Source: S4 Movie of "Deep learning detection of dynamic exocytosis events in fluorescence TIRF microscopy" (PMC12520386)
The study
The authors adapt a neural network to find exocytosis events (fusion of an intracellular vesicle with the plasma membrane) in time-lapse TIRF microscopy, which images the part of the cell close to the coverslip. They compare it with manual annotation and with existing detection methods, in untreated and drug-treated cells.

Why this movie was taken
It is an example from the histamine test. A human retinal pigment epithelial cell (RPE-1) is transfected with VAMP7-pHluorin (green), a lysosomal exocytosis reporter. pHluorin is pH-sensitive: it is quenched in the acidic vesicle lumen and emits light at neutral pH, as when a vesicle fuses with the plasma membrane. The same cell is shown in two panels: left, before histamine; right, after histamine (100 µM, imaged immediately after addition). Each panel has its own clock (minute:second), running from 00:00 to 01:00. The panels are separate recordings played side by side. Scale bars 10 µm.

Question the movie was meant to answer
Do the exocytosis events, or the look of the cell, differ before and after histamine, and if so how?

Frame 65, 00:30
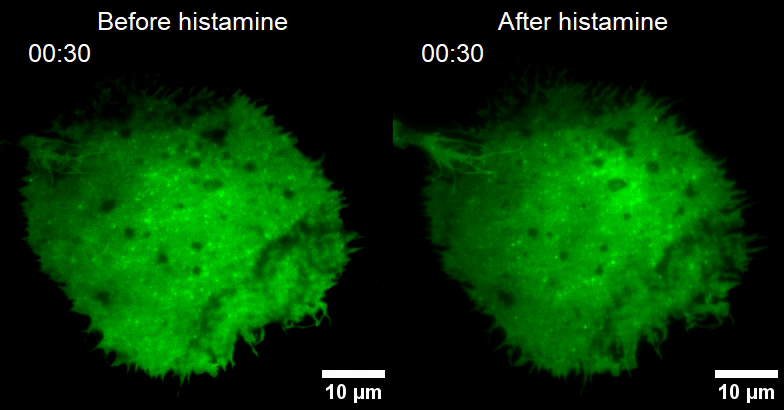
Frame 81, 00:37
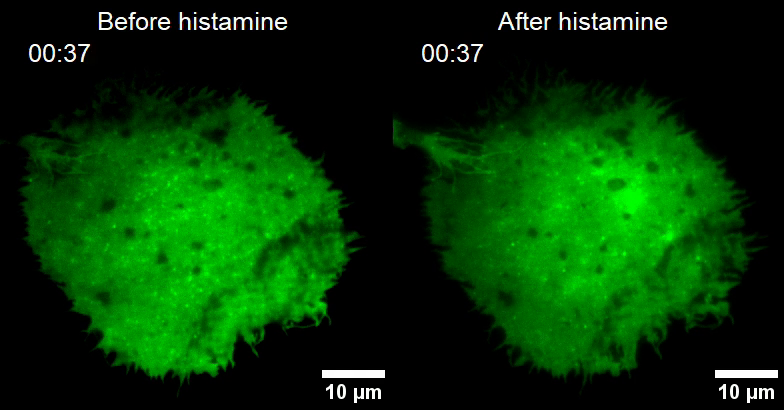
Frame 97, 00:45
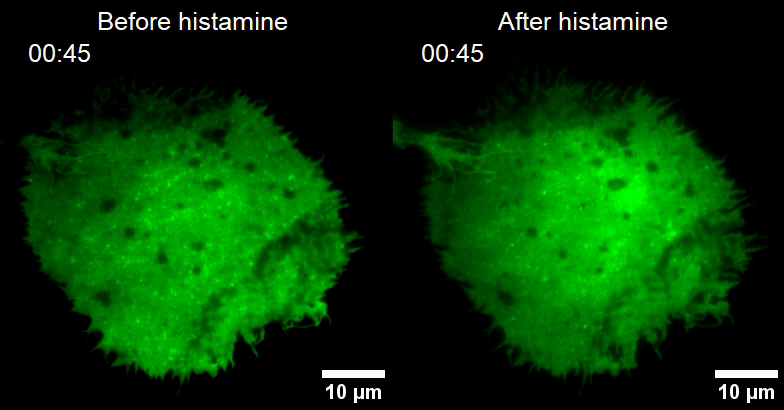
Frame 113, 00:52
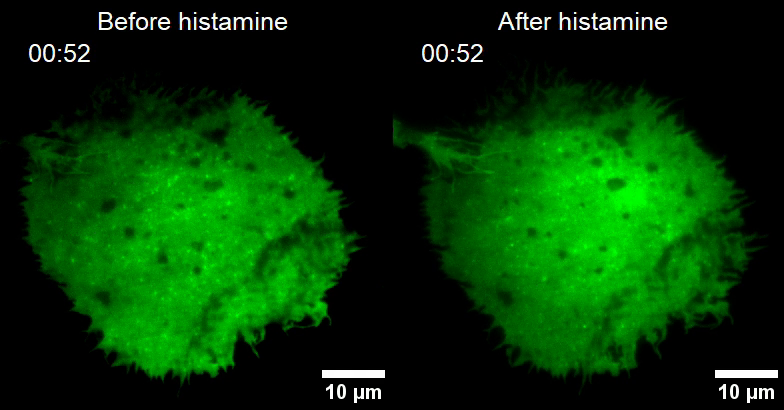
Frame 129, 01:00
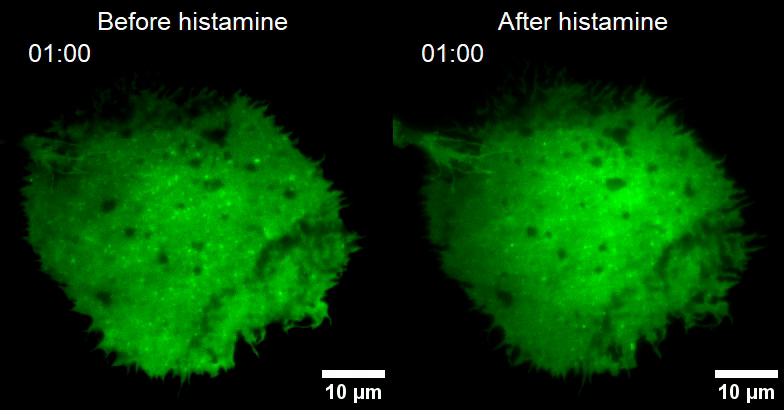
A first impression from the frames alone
Surface VAMP7 signal rises most when visible flashes are no longer at their largest or most frequent. Flashes peak at about 8-15 s and the largest come early. The broadest brightening of the centre comes later, at about 33-45 s, when flashes are smaller and fewer (about 20-22 per interval against 33). If flashes were the only source, the pool should climb fastest at the flash peak, less retrieval. The mismatch suggests a second contribution: many fusions below the flash threshold, slowed endocytosis of VAMP7, or the ventral membrane settling closer to the glass after Gq/Rho-type contractility. The whole centre brightening together at about 33-35 s favours a membrane-contact or retrieval term over a few local fusions.

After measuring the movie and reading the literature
Surface signal rise keeps pace with fusion flashes
In the one histamine-treated cell shown, the underside brightens steadily for about 45 seconds and then stops, and 415 counted flashes follow nearly the same course, so the reported lag between flashes and brightening is not there, although it is untested whether the flashes supply all of the light.

It cannot be tested here whether fusion supplies all the added light: that needs raw data, a membrane marker, an endocytosis block and an acid wash. What can be tested is the reported mismatch in time, in one cell and one histamine movie. It is not there.

Each fusion puts VAMP7-pHluorin into the plasma membrane, where it stays and spreads. After histamine the footprint climbs from 83 to about 124 grey levels while the same cell before histamine fades; three movies without histamine stay flat or fade. The rise is roughly constant to about 45 s and then stops; the centre is steepest in the first 15 s. Flashes over the whole footprint do not wane at 33-45 s: 65, 50, 70, 67, 70 per 16 frames, then 38 and 28, and injected flashes show no late loss of sensitivity. The reader was right that the largest flashes are early and, for the centre alone, that counts fall at 37-45 s. A level that accumulates was probably read as a rate.

Flash light and rate of rise go together: r 0.73-0.95 in bins, 0.61 after slow trends are removed (null 0.33), 0.51 across 84 blocks after time and place are removed (null maximum 0.12), and 0.38 when pixels within 8 px of flashes are left out. Releasing only detected flashes into a diffusing sheet gives 87% of the variance, and uniform or centre-weighted gain adds little.

Several results go the other way. A freely fitted fixed profile reaches 95%, although the remainder still follows the flashes (0.74; permuted at most 0.18). Leaving out 12 px leaves 24 blocks and no significant link. Shuffling event times still gives 74-79%. The rise runs about 1 s ahead of detected events at best correlation, and distance to the edge predicts a block's total rise better than its events. Fine contrast and edge sharpness fall in the histamine panel, so slight defocus, haze or membrane approach may contribute. Detected flashes directly account for about 40-55% of the net rise; the remainder is inferred.

The paper reports more fusion in 17 cells and calls the effect transient; I found no pool time course in it. Cumulative fusion matching an integrated membrane signal is known from chromaffin cells. The finding is ordinary.

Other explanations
(1) Membrane settling closer to the glass. For: dark-pixel contrast in the strongly rising area -0.104 to -0.065 (left panel -0.107 to -0.103); edge sharpness 0.1435 to 0.1176 in the right panel only; a free fixed-profile term fits 95%; distance to edge is a strong predictor. Against: rise correlates only 0.39 with starting brightness; uniform or centre-weighted gain adds 0-7% once events are in; most dark patches keep their hole/surround ratio (0.57 to 0.58-0.65; worst 0.64 to 0.77); event-locked residuals are not predicted. Main cause about 10%; minor addition about 40%. (2) Slowed endocytosis: uniform slowing should follow starting brightness and does not; a change local to fusion zones cannot be excluded. Main cause about 5%; minor about 25%. (3) Haze from focus drift or dequenched inner compartments: contrast slope 0.73 even where the rise is small suits mild defocus; it would not follow flashes. Main cause about 4%; minor about 35%. (4) Display scaling or clipping: cannot raise the centre while the low-event area stays near 1.07; about 1%.

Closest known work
Nearest: PMC1876815 (opened, passages). Chromaffin cells: averaged cumulative TIRF fusion events overlie the membrane capacitance rise over the whole recording (Fig 3C; 6 cells, n = 13). Same: cumulative counted fusions follow an integrated membrane signal. Differs: capacitance rather than a surface reporter, depolarisation rather than histamine, other vesicles. Left as new: only this reporter, stimulus and cell, n = 1. PMC5839777 (opened, passages): 100 uM histamine immediately raises CD63-pHluorin fusion in HeLa. Same: stimulus and fast burst. Differs: cargo and cell; passages read give no pool time course. PMC5525284 (opened, keyword search found no match; abstract): single-event release and diffusion model. PMC2794868 (abstract only): acidification to measure membrane-inserted pHluorin, the missing control. Ref 34 of the source, the earlier paper by the same group, was not found.

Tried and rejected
Steepest rise at 33-45 s: rejected. Fewer flashes then: rejected for the whole footprint, but true in the centre at 37-45 s. Jump at 33-35 s: rejected. Uniform or centre-weighted gain as main cause: poorer fit; a free fixed profile could not be rejected on fit alone. Drift, clipping, duplicate frames: not the cause. Hole filling as a proximity test: ambiguous. Leaving out event surroundings: holds at 8 px, fails at 12 px with 24 blocks left. Full absolute budget: not achieved from display-scaled 8-bit video.

